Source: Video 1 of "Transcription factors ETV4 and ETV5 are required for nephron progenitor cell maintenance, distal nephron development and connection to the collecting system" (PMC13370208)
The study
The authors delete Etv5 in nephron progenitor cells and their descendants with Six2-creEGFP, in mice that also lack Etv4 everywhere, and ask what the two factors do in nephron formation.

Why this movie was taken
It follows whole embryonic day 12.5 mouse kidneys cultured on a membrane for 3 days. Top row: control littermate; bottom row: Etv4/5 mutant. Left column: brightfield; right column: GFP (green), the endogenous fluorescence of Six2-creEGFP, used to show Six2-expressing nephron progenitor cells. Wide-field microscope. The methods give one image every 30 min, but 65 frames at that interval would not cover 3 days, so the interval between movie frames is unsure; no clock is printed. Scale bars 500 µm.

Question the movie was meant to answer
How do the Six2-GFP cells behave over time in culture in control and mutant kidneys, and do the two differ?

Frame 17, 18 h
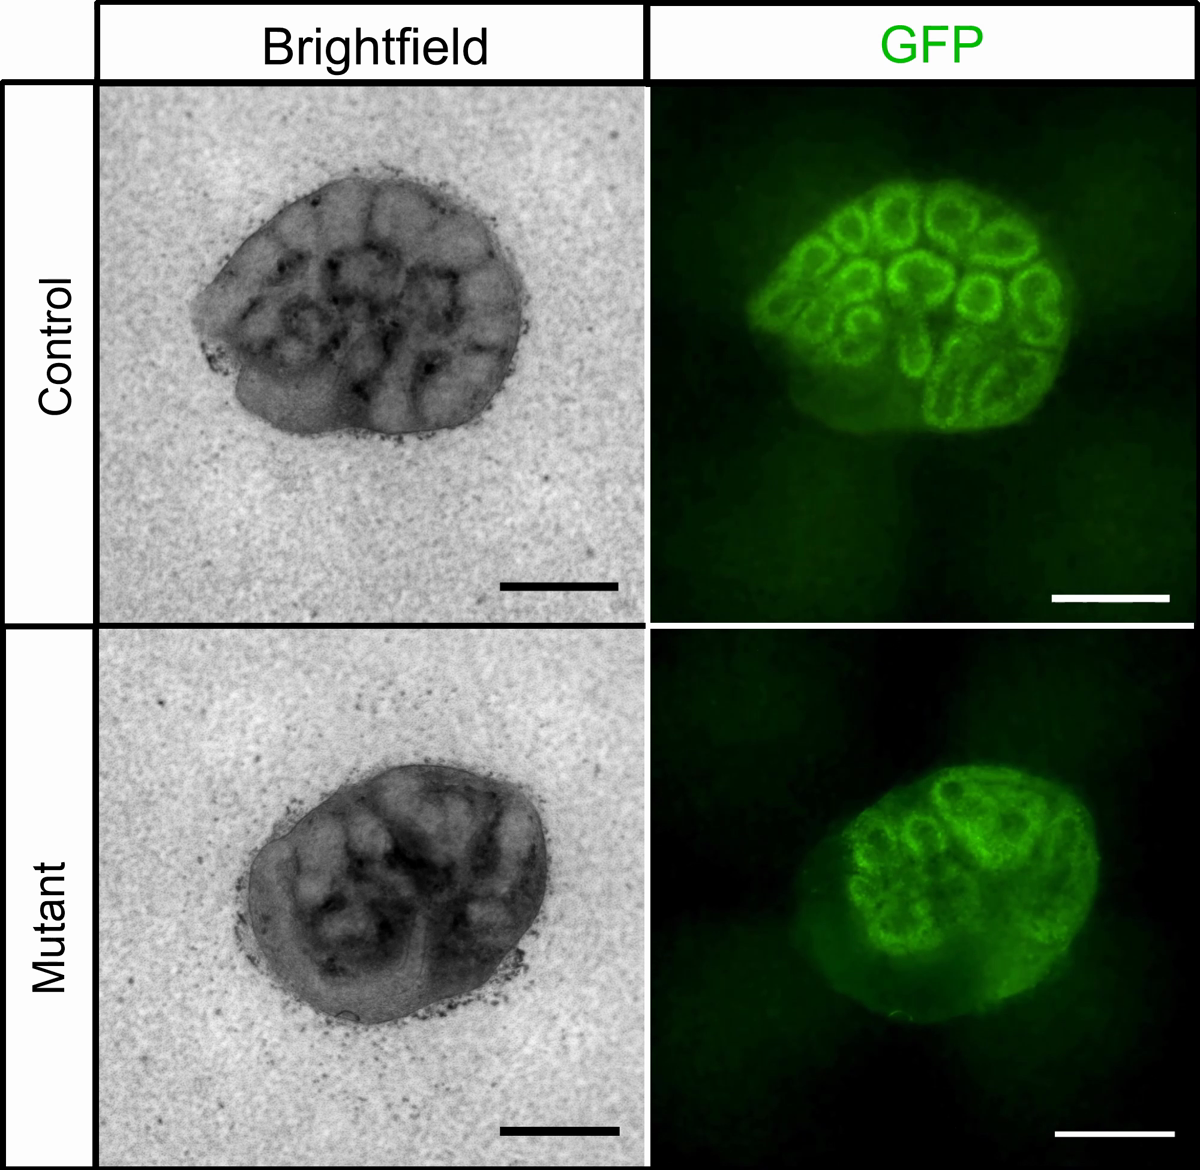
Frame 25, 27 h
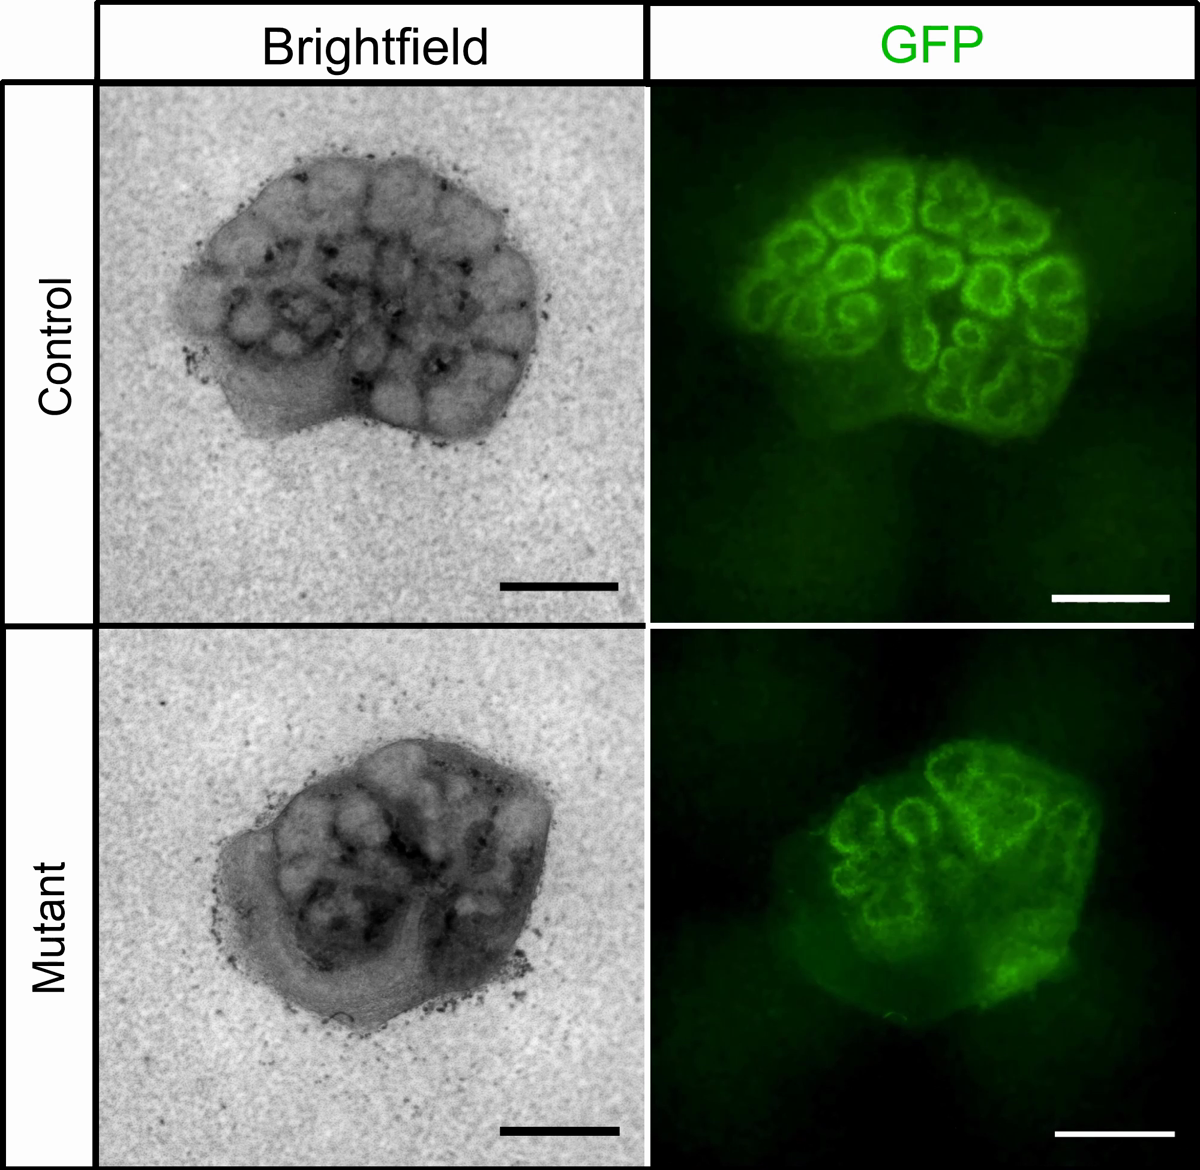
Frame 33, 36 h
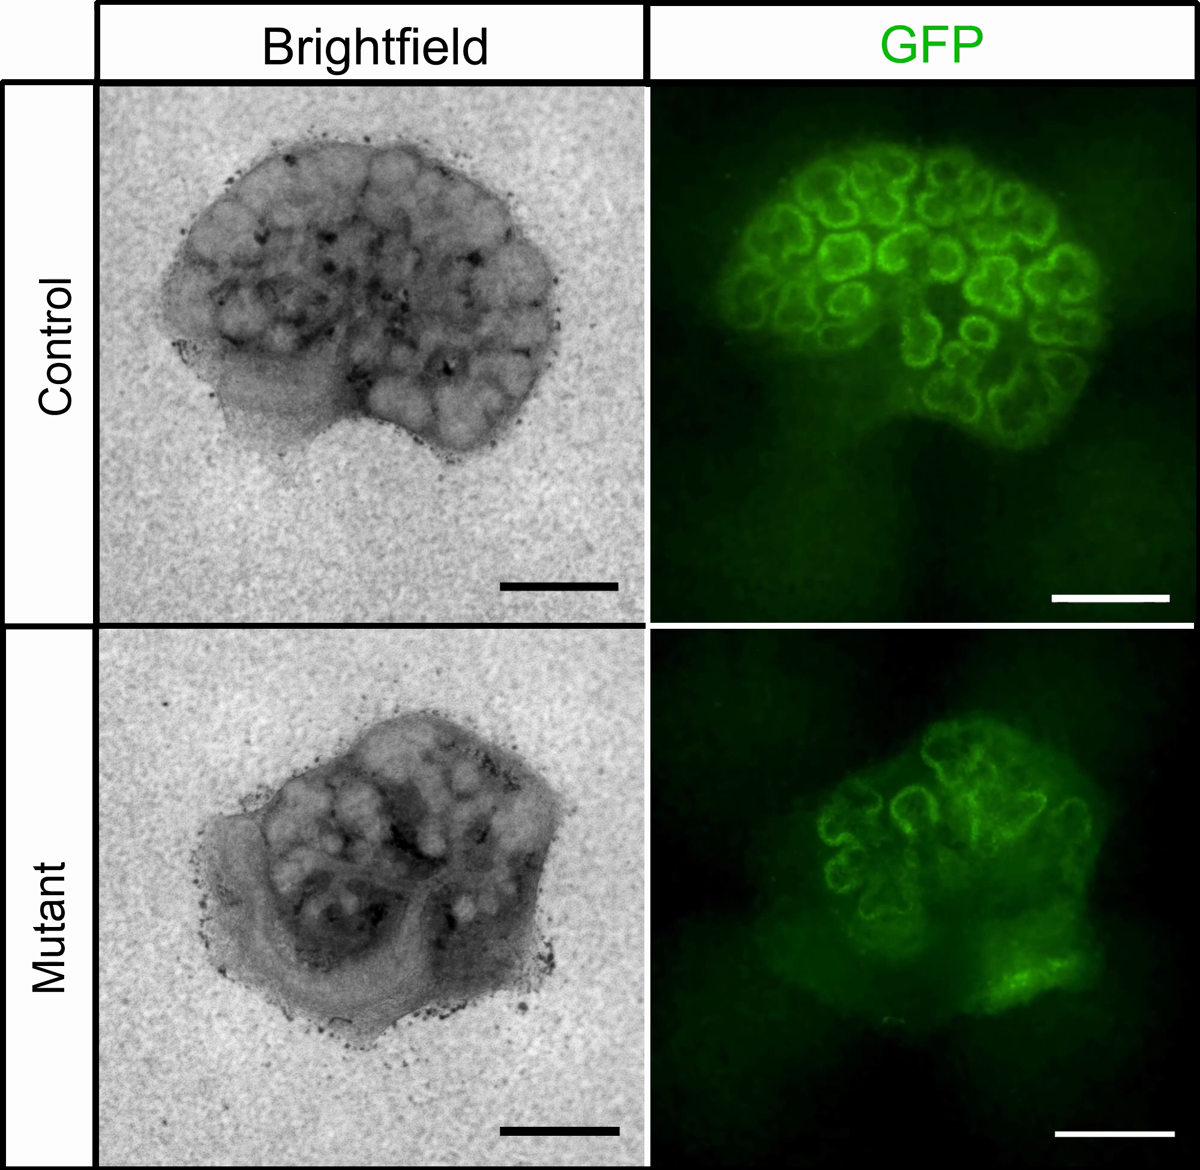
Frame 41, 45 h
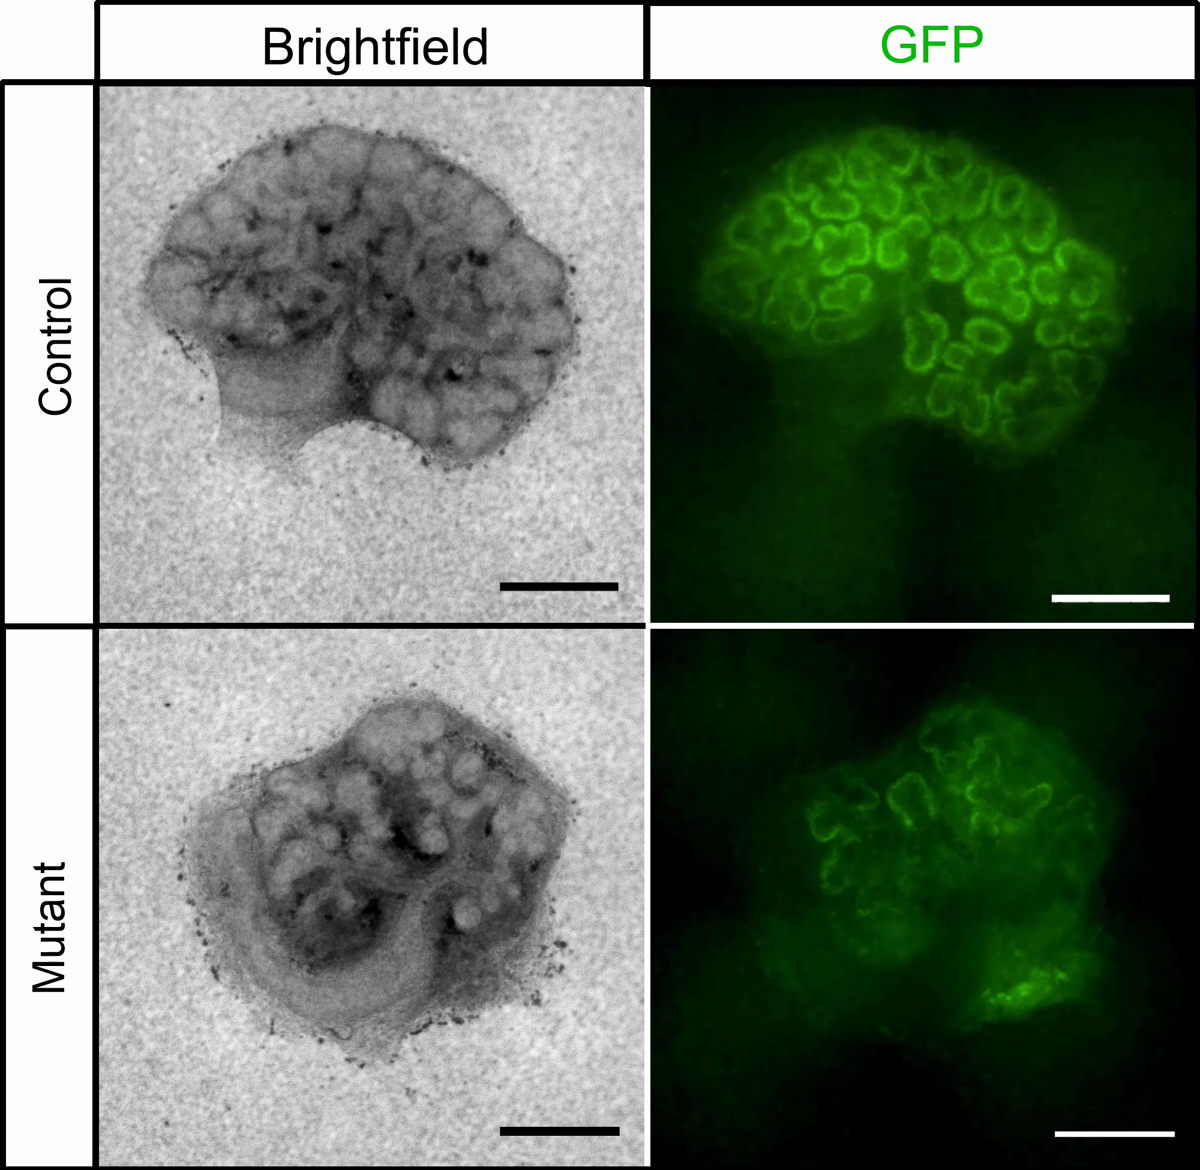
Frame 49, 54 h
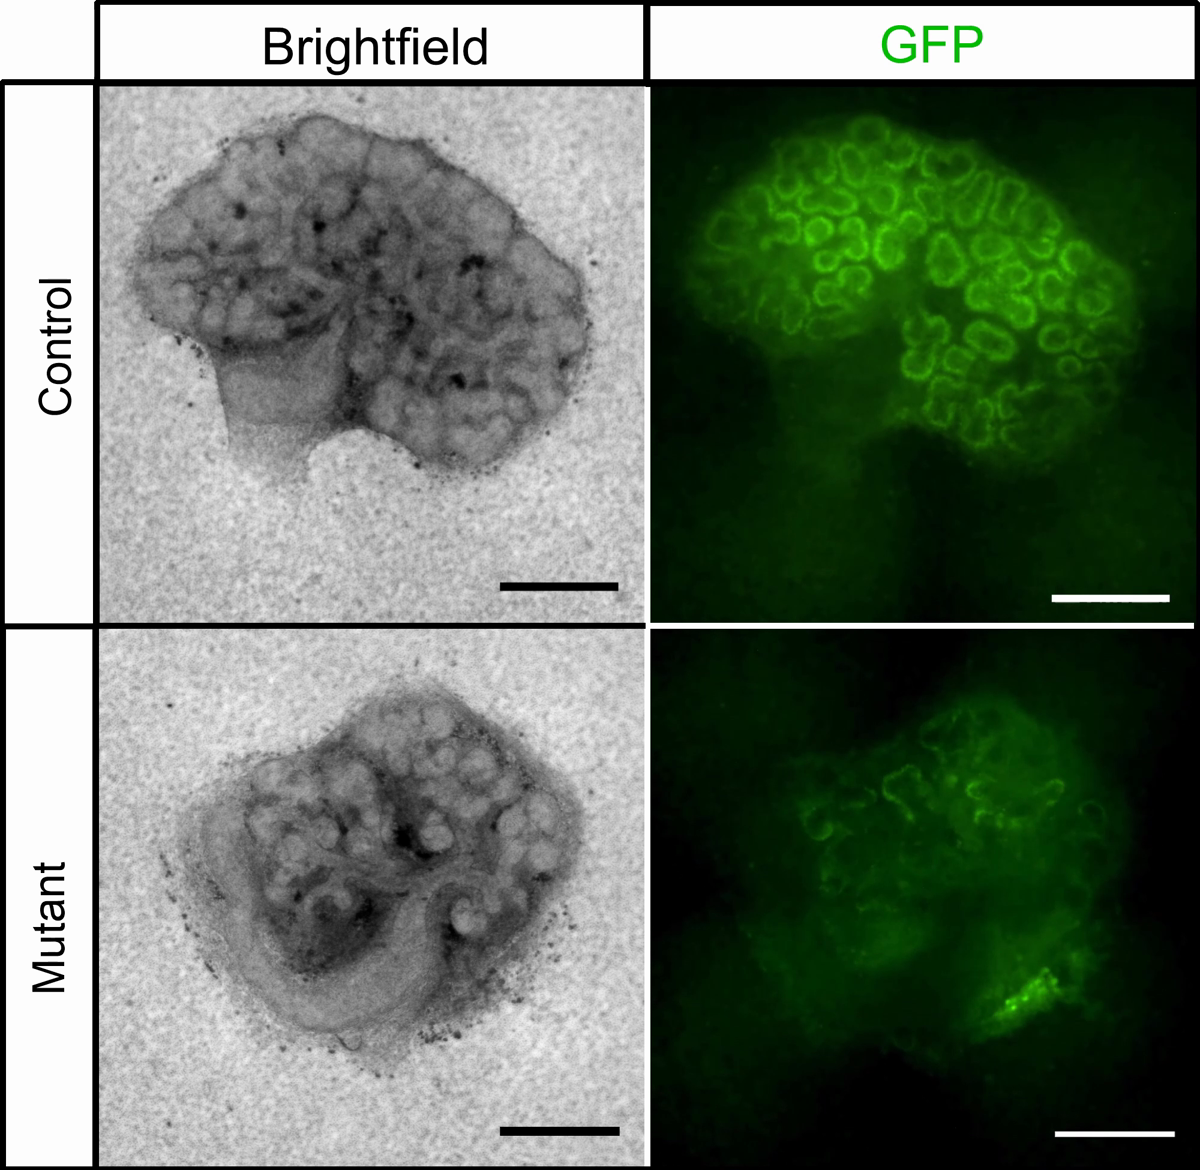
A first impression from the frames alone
A GFP-bright margin arises next to an uncapped, diffusely GFP-positive pole and becomes the brightest signal as the caps vanish. Seen: at about 16-24 h this pole has broad diffuse GFP without rings over dark, dense tissue. A streak then sharpens along the adjacent margin (about 24-36 h), becomes grainy (from about 36-45 h) and spreads along a ragged edge by 72 h, while the caps fade. The control shows no equivalent. My notes favoured dying, autofluorescent cells. The order, with uncapped haze first and the margin patch next to it, also fits progenitors that failed to attach to tips and drifted or were squeezed to the edge. Six2-expressing cells with no ureteric contact would be unexpected, because they would lack bud signals such as WNT9B. The frames do not show cells moving between the haze and the patch.

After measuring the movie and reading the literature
Glowing kidney edge is probably degenerating attached tissue
A green patch that outshines the fading progenitor caps in one cultured mutant mouse kidney brightens inside a separate lump of tissue already present at that edge, and its bright grains all sit on dark, opaque particles (24 of 24 at the end), so it is probably degenerating tissue rather than progenitors moving to the edge.

First, the limits. No second colour, death stain, antibody or replicate explant exists here, so what the grains are and why they form is untested. Everything below concerns one mutant and one control explant.

In the mutant, the Six2-GFP caps fade over three days while a granular green strip beside the base of the ureter becomes the brightest feature. That is real: its smoothed maximum rises from 134 at frame 1 to 209 at frame 57, while the rest of the kidney falls from about 200 to 122, without saturation of the smoothed peaks. Bright spots in the strip increase from 1 to 24.

The place and order need correcting. From frame 1 a separate lobe with debris along its edge lies against the kidney across a visible boundary, glowing at more than twice the level of the ureter. Cap-like GFP on the kidney side peaks at 149 and fades in place to 76 by 40 h, while the lobe rises from 86 to 152. Kymographs show no signal passing between them. This speaks against progenitors drifting to the edge, though single cells cannot be followed. The lobe brightens as its free edge retracts, and the bright band is then carried outward as it spreads.

The late grains look ordinary in brightfield. I counted how many lie on dark particles: 8 of 8 at frame 33, 14 of 14 at frame 41 and 24 of 24 at frame 65, where displaced points give 33-43%. GFP spots in the control kidney gave only 47 of 149, which is chance. I infer degenerating cells or phagocytes, with either autofluorescence or leftover GFP.

Some results weaken this. At the first streak the match is not significant (4 of 6 and 6 of 8). Debris outside the tissue hardly glows. Weaker matches occur elsewhere in the mutant, at the opposite ureter margin (9 of 10) and in the upper kidney (11 of 20). The lobe's early glow could mean it held Six2-GFP cells from the start, which is the main rival.

The control has no strip, but also no comparable lobe, so genotype cannot be credited.

The paper reports progenitor depletion, and its Figure 2E prints this strip without comment. A different mutant explant in Figure 6A also has a block of tissue beside the ureter. Detachment of progenitors is known from Wnt11 mutants, and macrophages clear misplaced Six2 cells in younger normal embryos. The strip is best treated as a probable dissection or culture feature that would distort a whole-explant GFP measure.

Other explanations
1. Six2-GFP cells already inside the lobe (a medial or rostral remnant, or cortex damaged in dissection) that keep or raise GFP, about 25%. Test needed: GFP/SIX2 antibody or second channel; cannot be run. For: lobe 79 versus ureter 34 at frame 1; peak rises to cap-like level; streak-stage grains are not yet significantly on dark particles. Against: no ring pattern; 24/24 late grains lie on opaque particles, whereas control progenitor GFP does not (47/149).
2. Progenitors detached from ureteric tips drifting or squeezed to the edge (the first reader's reading), about 7%. Test needed: single-cell tracking; cannot be run at this resolution, and optical flow gave no output. For: the areas adjoin; detachment is known in Wnt11 mutants. Against: in the one pole visible, the cap remnant and lobe are separate peaks, and the remnant fades in place.
3. Compaction, folding or focus alone, about 5%. For: brightening begins as the edge retracts, so it may add to the first streak. Against: the peak goes on rising to 209 at 63 h after the lobe spreads.
4. Display scaling or saturation, under 3%. Against: patch and caps change in opposite directions in the same panel, smoothed peaks below 255.

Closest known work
Nearest: PMC13370208 itself (opened), same explant, progenitor loss reported, patch printed in Fig. 2E without comment. What is left as new: the time course, the origin in a separate lobe and the match of grains to dark particles, in one explant.
PMC6281319 (opened, passages): in Wnt11 mutants Six2+ progenitors disperse and detach from tips, with early loss. Same: early progenitor loss. Differs: labelled cells tracked, dispersal within the niche; no bright granular margin in the passages read.
PMC6374076 (opened, passages): macrophages clear rostral Six2+ cells at E10.5-11.5, with Six2+ nuclei inside some macrophages. Same: a possible source of such grains. Differs: earlier, normal embryos.
PMC6363379 and PMC4468097 (abstracts only): progenitor migration; Six2+ maintenance in aggregates requires ureteric bud cells.

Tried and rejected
Kymographs across the margin: no transfer from pole to patch. Dense optical flow gave no usable output. A first brightfield/GFP correlation returned nothing and was rerun. Panel registration: outlines gave -9,+2 px; grains gave -4,+1, which was used because upper kidney, left kidney and control also best fit it at frame 65. Pixel correlation at that shift: patch -0.28, -0.31, -0.62 at frames 17, 33, 65; upper kidney -0.04 to -0.32, left kidney 0.00 to -0.33, dark wedge -0.04 to -0.52, ureter margin -0.40 to -0.49, control -0.16 to -0.15; because it rises in other mutant regions too, the per-grain count against displaced points replaced it as the main test. Faint late signal in a second dark wedge is mostly residual: mean fell from 75 to 51-54. Control lower-edge maximum in a check hit the scale bar and was dropped. RGB ratios only reflect the green colour table. A search for autofluorescent debris in kidney explants found nothing specific.

